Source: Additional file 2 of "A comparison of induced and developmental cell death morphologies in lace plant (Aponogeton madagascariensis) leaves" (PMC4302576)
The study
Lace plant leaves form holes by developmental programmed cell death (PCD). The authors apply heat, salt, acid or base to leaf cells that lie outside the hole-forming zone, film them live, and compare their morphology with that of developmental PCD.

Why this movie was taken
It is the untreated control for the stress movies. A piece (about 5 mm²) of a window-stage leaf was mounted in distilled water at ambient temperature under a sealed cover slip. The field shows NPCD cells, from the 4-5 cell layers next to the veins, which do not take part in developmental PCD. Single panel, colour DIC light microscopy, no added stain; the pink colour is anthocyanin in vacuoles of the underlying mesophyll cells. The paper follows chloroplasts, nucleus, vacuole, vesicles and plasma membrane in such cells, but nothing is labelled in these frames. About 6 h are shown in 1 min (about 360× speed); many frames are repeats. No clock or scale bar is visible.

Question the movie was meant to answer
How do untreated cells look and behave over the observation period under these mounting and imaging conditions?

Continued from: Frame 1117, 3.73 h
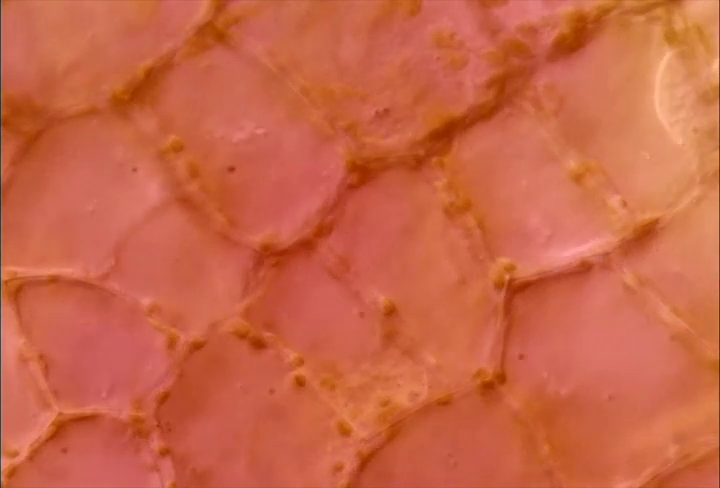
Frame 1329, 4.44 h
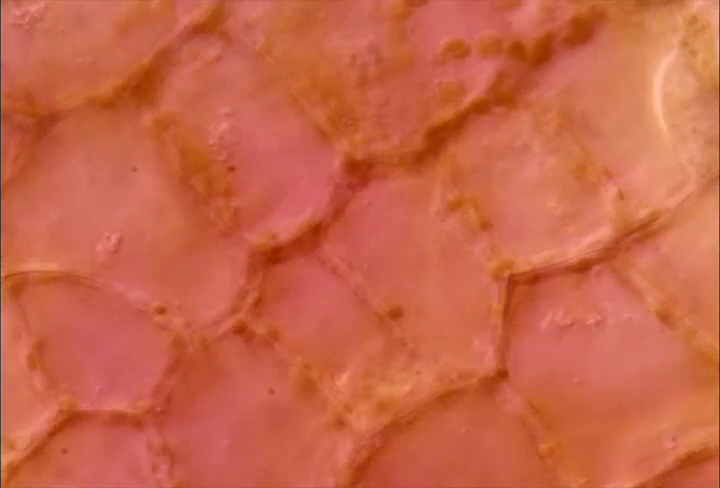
The cells remain compartmented and active past four hours, with vacuolar inclusions now much more conspicuous. At about 4.08 h coarse, branched aggregates stand out within a minute in the lower-right cell and the right neighbour, just as large oval chloroplasts sharpen in the upper cell. Their sudden appearance is therefore a change of focal depth. Yet when the upper cell's chloroplasts were equally sharp before 2.5 h, the lower-right cell showed at most a small clump; its largest aggregate now covers about four times the area. Inclusions have probably accumulated in the meantime. In lace plant, large vacuolar aggregates mark late-PCD cells, while NPCD vacuoles hold little or no material [PMC6817616], so this may be a mild response to mounting.

Above the central cell, the aggregate loosens, reforms as a chain and shifts away from the central cell by 4.44 h, fitting stirred sap plus Brownian motion. In the upper cell, the ovals regroup into a file by 4.32 h. They are probably mesophyll chloroplasts.

Wrinkled cytoplasm returns across the right neighbour, so the clearing I described was reversible or partly focal. The far-right crescent persists. The strand at the left is not visible at 4.44 h.

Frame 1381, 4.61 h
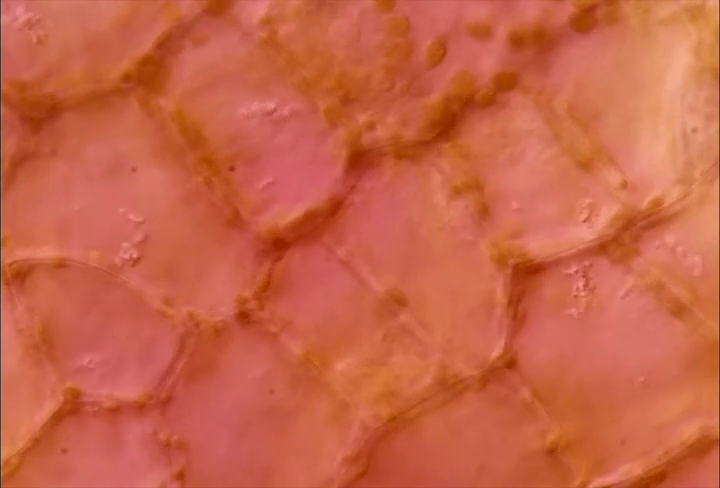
The vacuolar inclusions are jostling and reassembling independently in each cell, so the sap remains fluid after four and a half hours. In the lower-right cell, a loose row below the upper wall gathers into a clump and by 4.58 h becomes a chain pointing away from that wall. In the right neighbour, a small aggregate drifts toward the oblique border on its right, while the one above the central cell goes from an irregular clump to a flat chain. A shared specimen shift could not produce these separate changes; Brownian motion plus stirring by nearby streaming probably does. Over these ten minutes the aggregates rearrange without clearly growing, so any accumulation is slower than this.

In the large upper cell, the chloroplast file breaks into a scattered group, probably through actomyosin transport helped by a change of focus, while the chloroplast on the central cell's line stays put. At the far right, the crescent doubles at 4.55 h and then blurs into a straighter edge, as focus passes through the curved surface of the nuclear region.

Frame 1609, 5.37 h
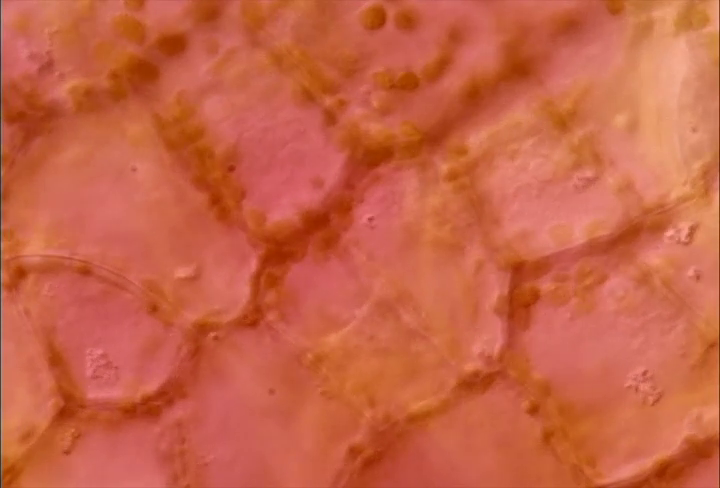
The vacuolar sap is still being stirred past five hours, so the cells remain active. In the right neighbour, the inclusion aggregate leaves its lower corner, crosses toward the cell's middle, is back near the lower wall at 5.12 h and lies near the oblique border by 5.37 h. In the lower-right cell, the aggregate travels from the upper wall toward the cell's middle. These separate paths between fairly steady walls again suggest drag from nearby streaming plus Brownian motion.

The central cell now shows inclusions too, first clearly beside its right wall near 4.93 h, and the small pigmented cell at the left carries a coarse cluster. The aggregate above the central cell drops out of view by 4.74 h as wrinkled cytoplasm appears there, so focal depth decides part of what is seen, although several cells now carry larger clusters than in the first two hours.

In the central cell, the granular patch spreads upward from the bottom wall and gains a curved edge, perhaps tonoplast. Beneath the upper wall of the lower-right cell, chloroplasts wider than its own wall-lining ones come into view, probably mesophyll chloroplasts as focus moves deeper. I see no general retraction.

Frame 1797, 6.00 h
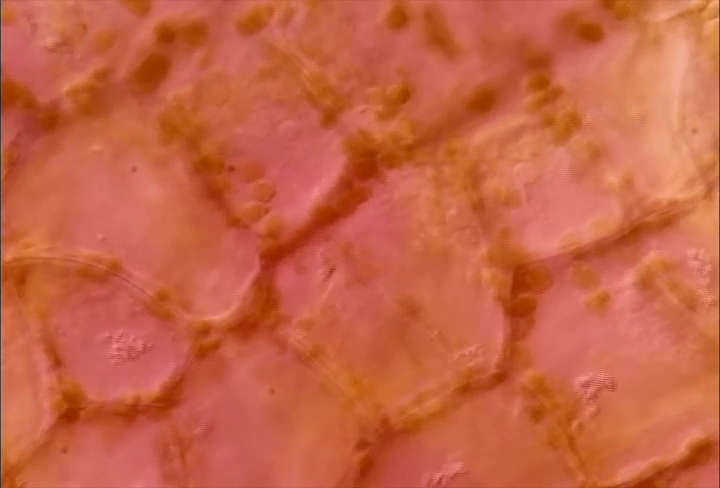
The cells finish the six hours alive and compartmented, with sap and cytoplasm still moving. In the central cell, one inclusion aggregate climbs along the right wall by 5.48 h and is back in the lower-right corner by 5.90 h, while another stays near the left wall. In the lower-right cell, the aggregate shifts toward the central cell's side and changes shape. Comb-like streaks through several clumps at 6.00 h show motion within one video frame. Brownian motion plus stirring by nearby streaming still fits best.

For a moment at 5.58 h focus returns to the upper plane. The walls are crisp, chloroplasts sit on the central cell's straight line, and most aggregates vanish, though one reappears above the central cell. Inclusions therefore lie at different depths, and the surface cells still look intact.

At the deeper plane, the pigmented cell above the central one loosens its band of large, probably mesophyll, chloroplasts into separate ovals at one corner. The central cell's granular patch loses the curved edge I called perhaps tonoplast. The far-right edge remains, faint and out of focus.

I see no general retraction and no loss of tint from the mesophyll. Mounting and imaging alone therefore caused no visible death here, although viability was not tested with a stain.

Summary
Each cell is mostly a large, sap-filled vacuole. Its tonoplast holds the sap apart from a thin, chloroplast-bearing cytoplasm, which turgor presses against the wall. Over six hours the cells kept this organisation while rearranging its contents. Chloroplasts along the large upper cell's lower wall packed together and loosened within minutes (0.53-0.79 h), probably through actomyosin streaming, though actin was unlabelled. Transvacuolar strands formed, moved and were withdrawn: one moored the granular body at the far right until about 0.48 h, and others crossed the cell at the left at 0.65-0.70 h, 1.20 h and, probably, from 3.45 h. The far-right body, with a rounded outline inside at 0.00 and 2.46 h, is very probably a nuclear region bulging into the vacuole; it kept reshaping without spreading. A similar pale body lay in the right neighbour's wrinkled cytoplasm at 0.00 h and 0.97-1.71 h. Refractile vacuolar aggregates jostled and travelled separately in different cells, as expected from Brownian motion in fluid sap stirred by streaming, and became larger after about 4 h. Refocusing and specimen shifts (0.64, 0.97, 2.46, 2.97, 4.08 and 5.58 h) produced several apparent upheavals. The mesophyll's tint did not fade.

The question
Untreated cells look alive and compartmented for about six hours: strands and cytoplasm keep remodelling, inclusions keep moving in sap, chloroplasts stay discrete, and protoplasts show no general retraction. Frames at 0.00, 0.79, 2.97 and 6.00 h show the persistent walls and compartments; the sequences at 0.0-0.79 h and 4.4-5.4 h show movement. In the paper's 55 °C movie, by contrast, tonoplast collapse and plasma membrane retraction become plain. For gross morphology, then, mounting and imaging caused no visible death in this field. The answer remains partial. Nuclei are probable but unstained, the plasma membrane was not resolved from the wall, focus drifted, no viability stain was used, and retained anthocyanin reports mesophyll vacuoles more than the surface cells. The larger aggregates leave mild mounting stress possible.

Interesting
First, refractile aggregates are small and sparse in the first two hours but coarse in several cells after 4.08 h. That step was a focus change, yet at similar depths before 2.5 h the lower-right cell's largest clump covered only about a quarter of the later area. I am moderately confident they grew. In lace plant, vacuolar aggregates characterise late-PCD cells and become large after autophagy modulators, whereas NPCD vacuoles hold little material [PMC6817616]; here they may be autophagic or stress products in cells that survive. Repeated z-stacks with acridine orange, in aerated and sealed mounts, would test this.

Second, wall-lining chloroplasts regroup within minutes, while the larger ovals in the upper cell and those on the oblique lines stay nearly still for tens of minutes (1.45-1.8 h; the central cell's around 2.0-3.0 h). This may reflect epidermis and mesophyll with different streaming, or local anchoring. I am moderately sure of the contrast. Confocal stacks with labelled actin, then latrunculin, would separate these explanations.

Third, the far-right nuclear region loses its strand and then alternates between dome and long arc. Strands may help position the nucleus, or the shape may only follow cytoplasm flowing round it. I am fairly confident of the nuclear region but unsure of the cause. A nuclear stain with a tonoplast marker would decide.

